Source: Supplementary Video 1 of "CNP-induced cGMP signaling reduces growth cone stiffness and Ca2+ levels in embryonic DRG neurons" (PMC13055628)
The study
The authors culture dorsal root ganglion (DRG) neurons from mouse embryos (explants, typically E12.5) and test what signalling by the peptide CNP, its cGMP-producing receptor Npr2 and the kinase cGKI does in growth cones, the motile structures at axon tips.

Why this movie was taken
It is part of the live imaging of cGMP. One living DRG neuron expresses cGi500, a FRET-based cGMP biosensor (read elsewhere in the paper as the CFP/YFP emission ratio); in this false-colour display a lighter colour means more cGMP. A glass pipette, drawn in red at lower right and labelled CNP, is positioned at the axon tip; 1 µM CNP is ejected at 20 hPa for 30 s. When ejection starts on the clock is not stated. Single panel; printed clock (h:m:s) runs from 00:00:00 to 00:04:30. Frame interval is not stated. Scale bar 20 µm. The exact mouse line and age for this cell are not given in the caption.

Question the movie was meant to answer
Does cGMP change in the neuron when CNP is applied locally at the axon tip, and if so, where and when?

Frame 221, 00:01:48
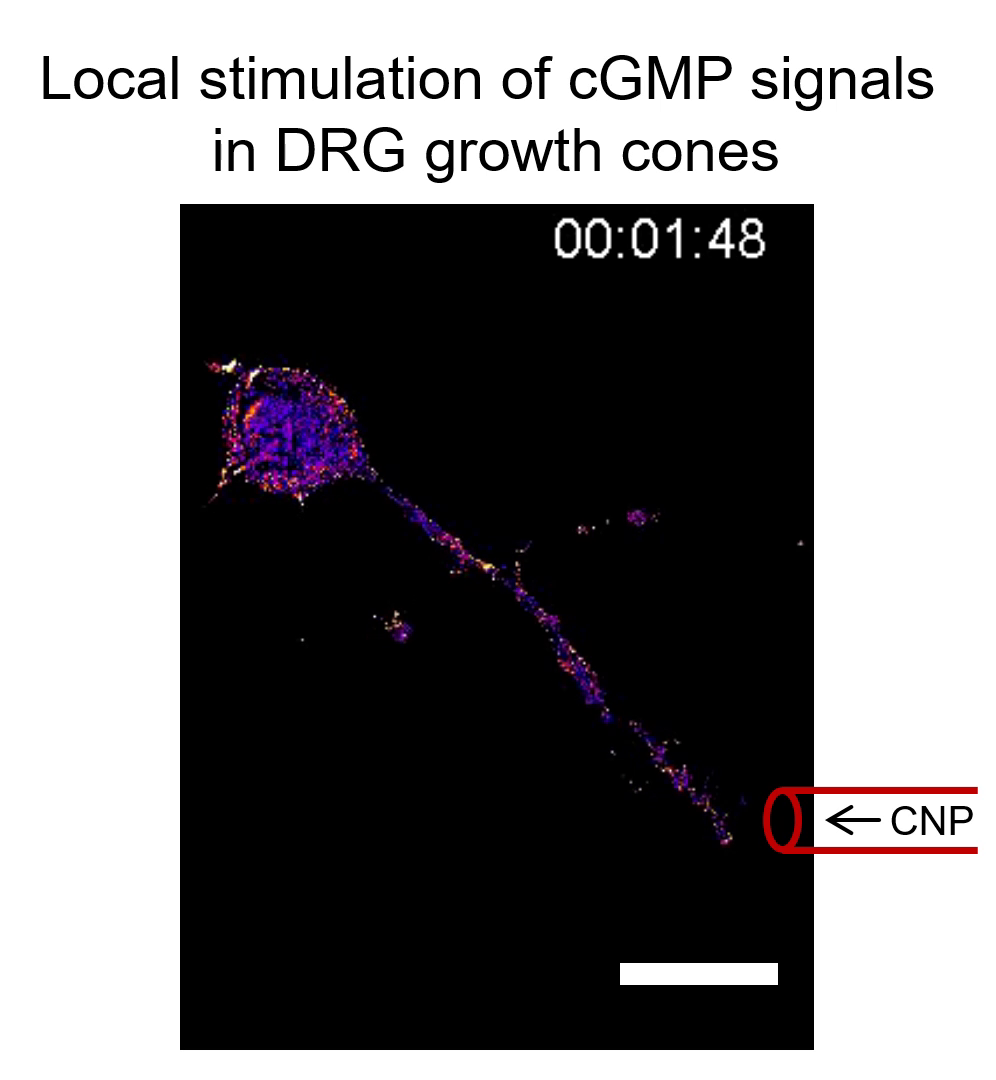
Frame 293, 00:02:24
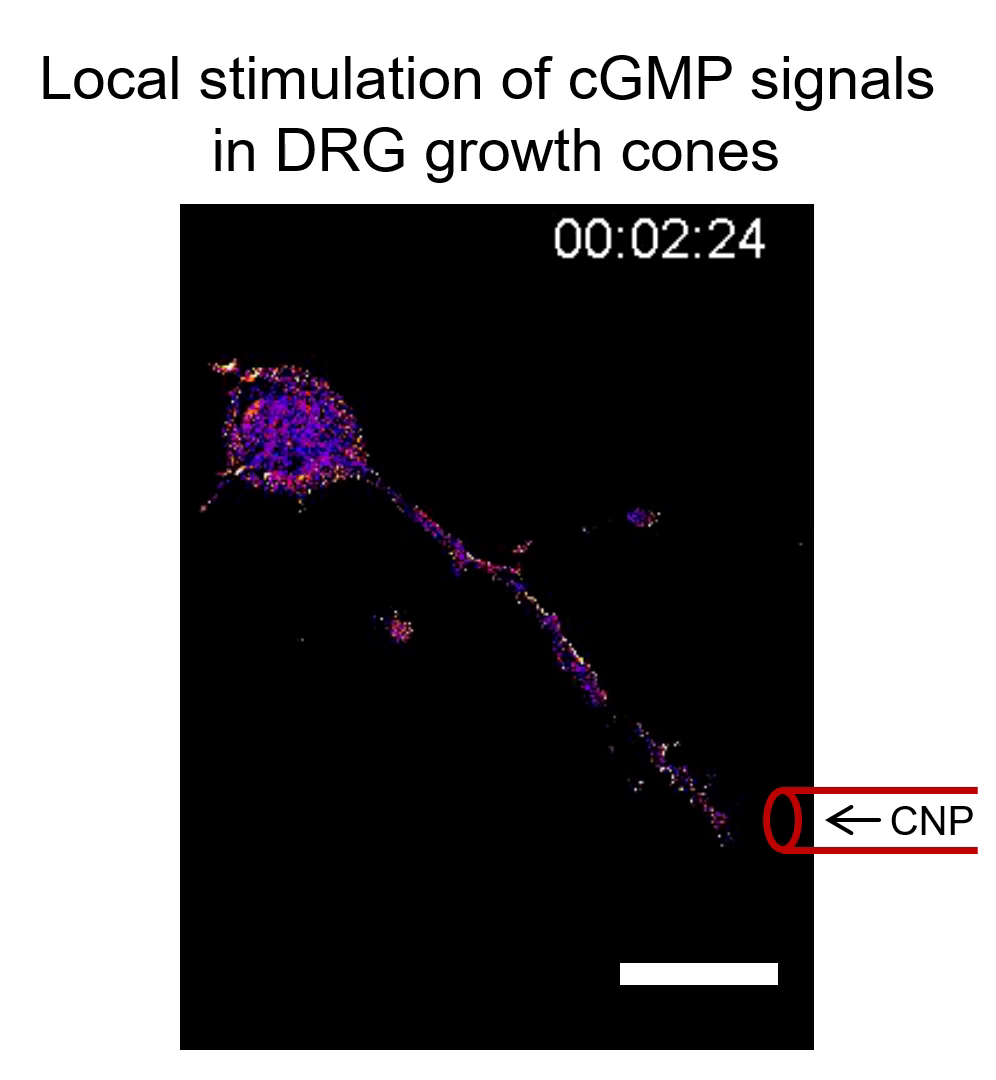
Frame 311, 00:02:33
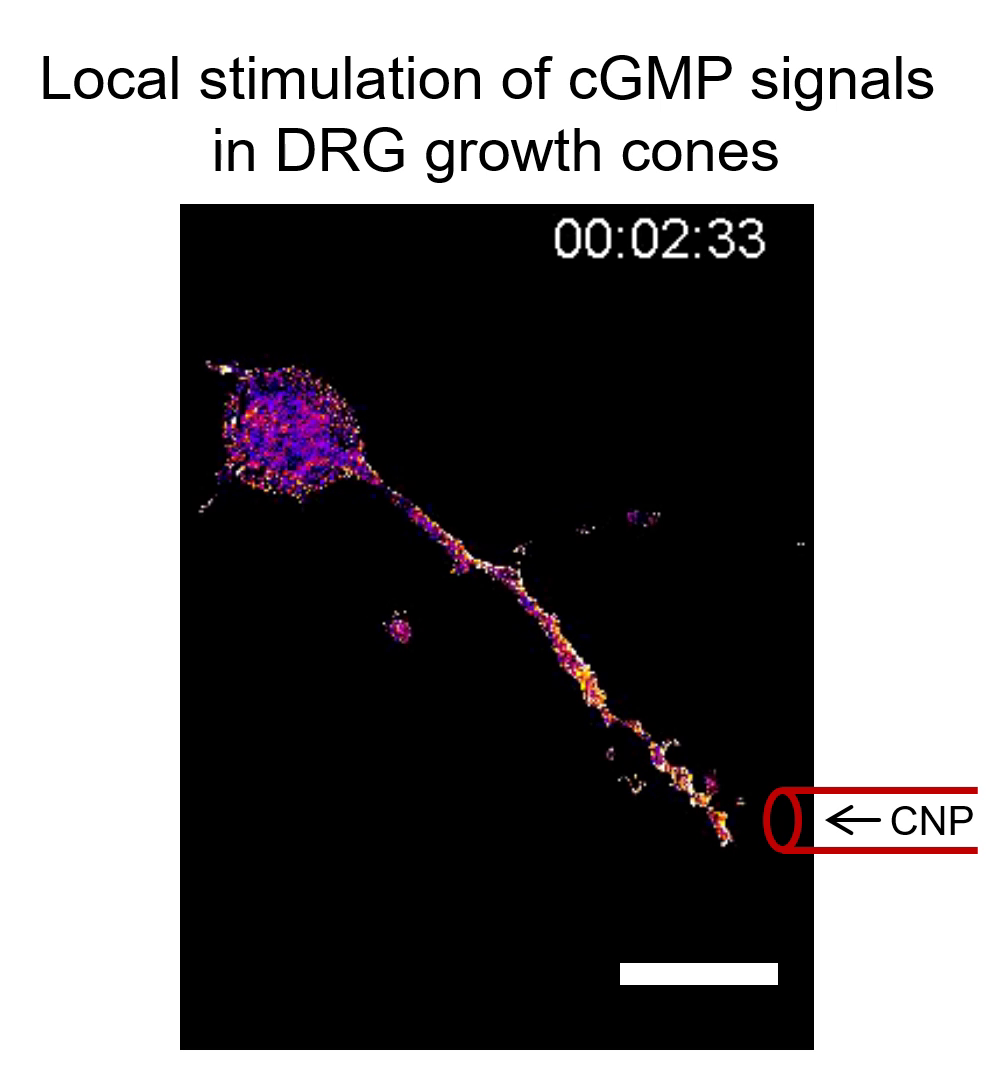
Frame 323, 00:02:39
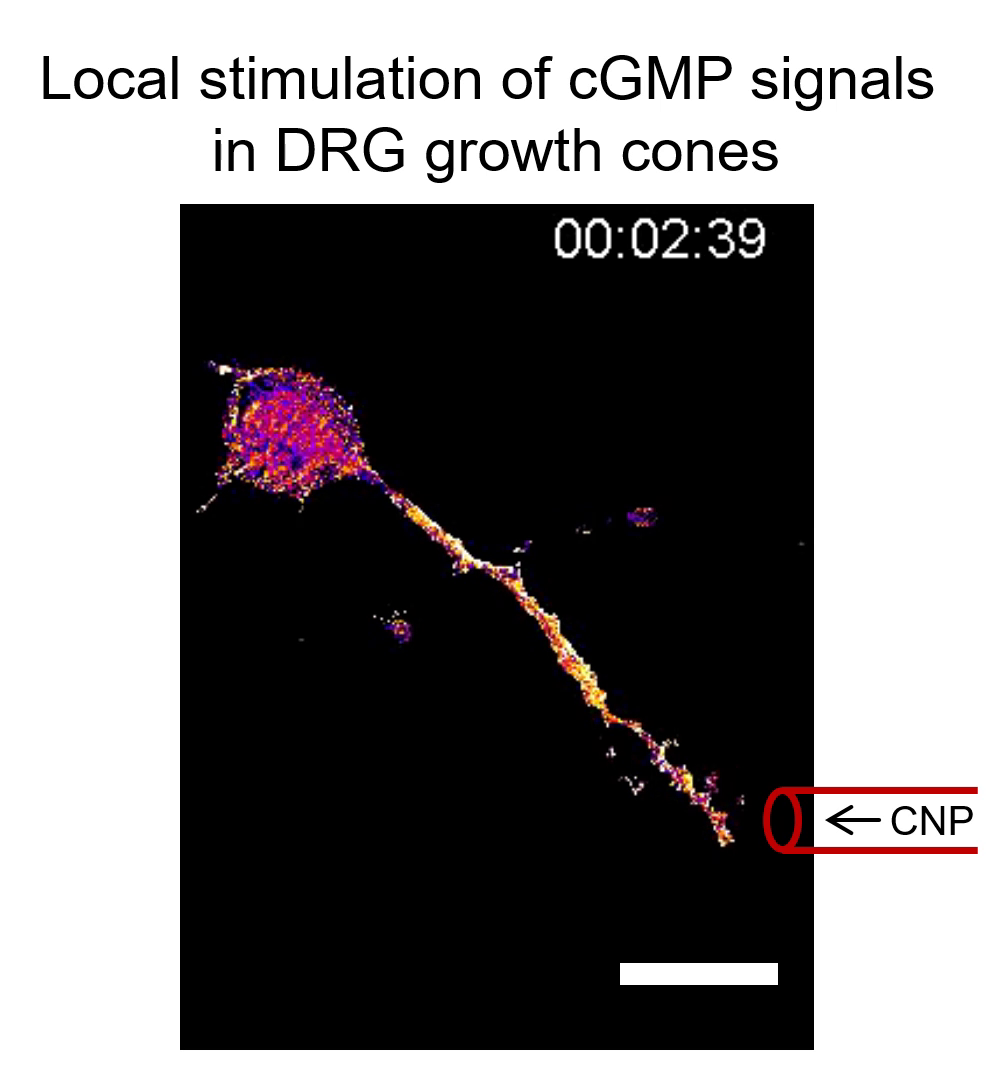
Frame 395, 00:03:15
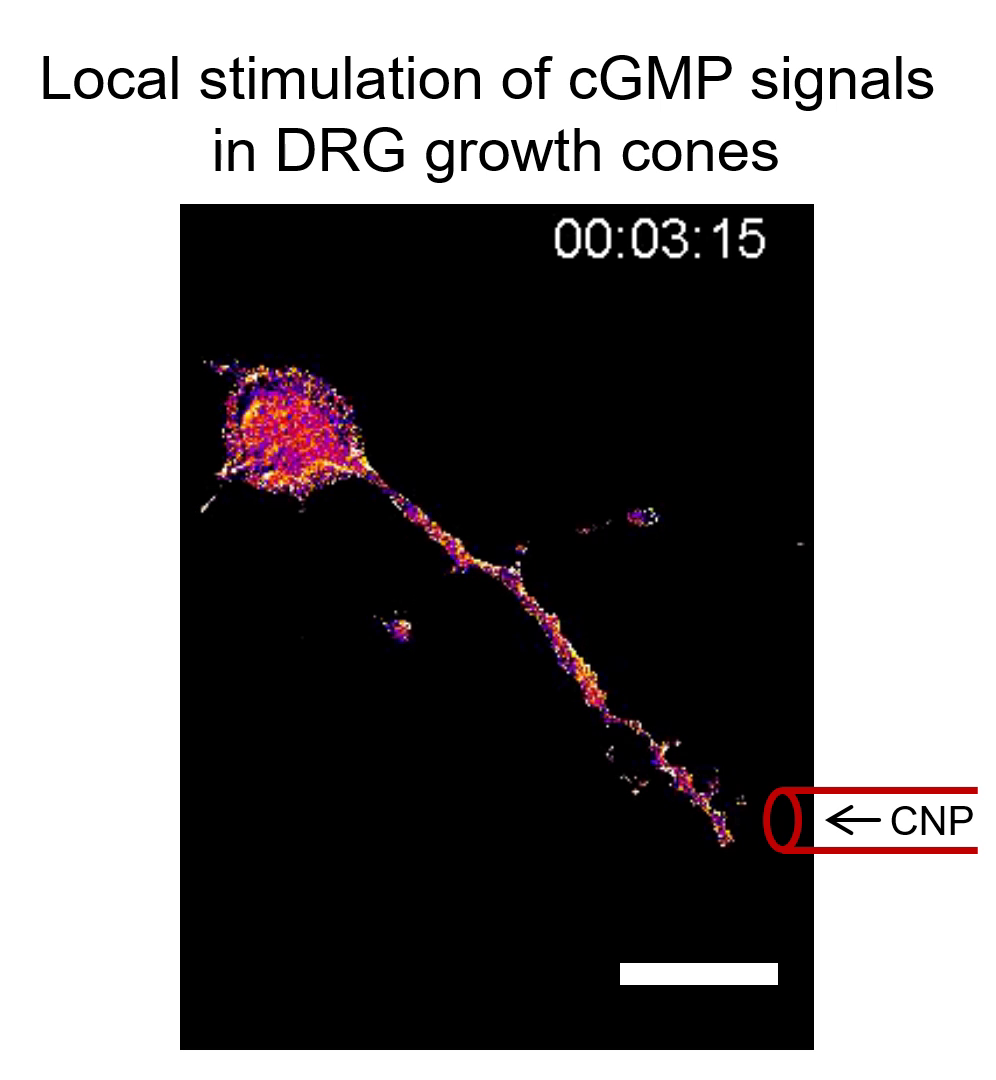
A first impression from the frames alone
The shaft climbs past the growth cone although the growth cone responds first. Seen: the tip is high at 00:02:33 and then holds level, while the swelling and the shaft beyond the side twig become the brightest parts by 00:02:39. Inference: a passive spread from the tip should not exceed its source, so the shaft probably makes its own cGMP, or the tip has stronger breakdown or faster receptor desensitization. The growth cone may thus be tuned for speed and not amplitude. Sensor saturation and noisy ratios in the thin tip are real alternatives.

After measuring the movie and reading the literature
Axon shaft outshines the CNP-stimulated growth cone
In one sensory neuron given one puff of CNP at its tip, the cGMP sensor colour climbs slightly earlier at the tip but peaks higher just behind it; why is not settled, and the simplest account is that CNP also reached the axon and cell body directly while the thin tip reads too low.

This rests on one neuron and one puff, without replicate, calibration or dye control, so only the picture is established and not its cause.

Seen. CNP binds Npr2, a cGMP-making receptor, and a puff at the axon tip should raise cGMP there first. It does, narrowly: half-rise is 150.9 s in the growth cone, 152.0 s in the swelling behind it, 154.0 s in the proximal shaft and 157.5 s in the soma, with images 3 s apart. The cone then stays flat at about 117 while the swelling reaches about 160 and the shaft about 134; intervals do not overlap. In finer bins, 7 of 8 swelling bins but only 5 of 14 shaft bins pass the brightest cone bin. The reversal is therefore mainly in the swelling. Clipping, drift and channel misalignment do not explain it.

Inferred. The reader proposed local synthesis in the shaft, or a tip with faster breakdown or desensitization. For the second, the tip should decay earlier. It does not do so consistently: 169.1 s against 172.4, 172.3 and 168.8 s. A small width-adjusted deficit in the cone at peak remains (18 +/- 6.7), but it is absent late and not significant with strict matching.

Local synthesis is better supported, from timing rather than amplitude. The soma holds about 19 times the volume of axon and cone, yet is at 80% of its rise within about 12 s of onset. An ordinary tip source cannot fill it, and a model in which CNP sweeps along the cell fits the five regional traces better than a tip-only source. Against this, a tip far above the sensor's range could fill the soma, the winning model has more freedom and sits at grid edges, and with one common gain neither model gives the reversal.

The rest may be read-out: thin segments read low, as residual background would make them. But the width relation reaches only p=0.06 when neighbouring bins are respected, so this too is unproven.

The paper says cGMP spread along the axon to the soma. None of its five figures plots this experiment, and I found no control for spread of the puff. The new part is the amplitude order and this doubt about the spread, in one cell. A dye in the pipette, a mid-shaft puff and saturating cGMP-analogue calibration would decide it.

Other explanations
1. Spread inside the axon from the tip, the paper's reading (0.25): for, tip-to-soma order, delays compatible with D about 150 um2/s, and a saturated tip can fill the soma. Against, worse joint fit and it needs separate read-out compression to reverse the amplitudes.
2. Real tip biology, stronger breakdown or faster Npr2 desensitization (0.15): for, width-adjusted peak deficit and peak/late 2.01 (cone) vs 2.35 (shaft), p=0.036 uncorrected, bins not independent. Against, half-decay 169.1 s cone, 172.4 swelling, 172.3 mid, 168.8 proximal: no consistent tip-early decay; strict width matching p=0.32 (5 vs 11 bins).
3. Read-out only, with no statement about where cGMP was made (0.1): width relation as above; fails to explain why cone and shaft are equal late.
4. Channel misregistration: present (mid-shaft resting luma 23 vs 45 on its two sides), but the swelling's centre (172) exceeds the cone's centre (122) at peak, so not the main cause.
5. Clipping or global display change: rejected. Two of two detached fragments do not jump with the axon, although both creep up later, the right one from 32-35 to 50-64, so they are imperfect negatives and late drift cannot be excluded.

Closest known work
Nearest opened: PMC13055628 (source) - same movie, reports tip-first then spread to soma. Left as new: the amplitude order (swelling, and modestly shaft, above cone in 1 of 1 cell) and the question whether extracellular CNP accounts for the spread.
PMC5983660 (opened, passages): PDE2A is the relevant PDE for CNP-induced cGMP in embryonic DRG neurons; no tip-shaft cGMP comparison in the passages read.
PMC6166100 (opened, passages): cGKI in growth cone, shaft and soma of cultured DRG neurons; no live cGMP in the passages read.
PMC6121606 (opened, passages): same cGi500 line, cerebellar neurons, no response to CNP.
PMC6820734 (abstract only): high-affinity cGMP sensors used in neurons.
Seven searches found no report of a shaft exceeding a locally stimulated growth cone in cGMP; titles and abstracts of open papers only. Schmidt et al. 2016 (cited) was not opened.

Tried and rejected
Full-RGB LUT inversion (residual about 60) replaced by luma plus a down-weighted-chroma check. Clipping, drift and misregistration as sole cause rejected. Earlier tip decay looked for and not consistently found. Wave speed cannot separate diffusion from a CNP front (its soma sink was arbitrary). Hillock-to-far-soma gradient: none seen, far side no later, but not decisive at 3 s. Width correlation did not survive at 0.05 when neighbouring bins were respected. Corrected from my first version: soma at 2:42 is about 80% of its own rise, not half to two thirds.

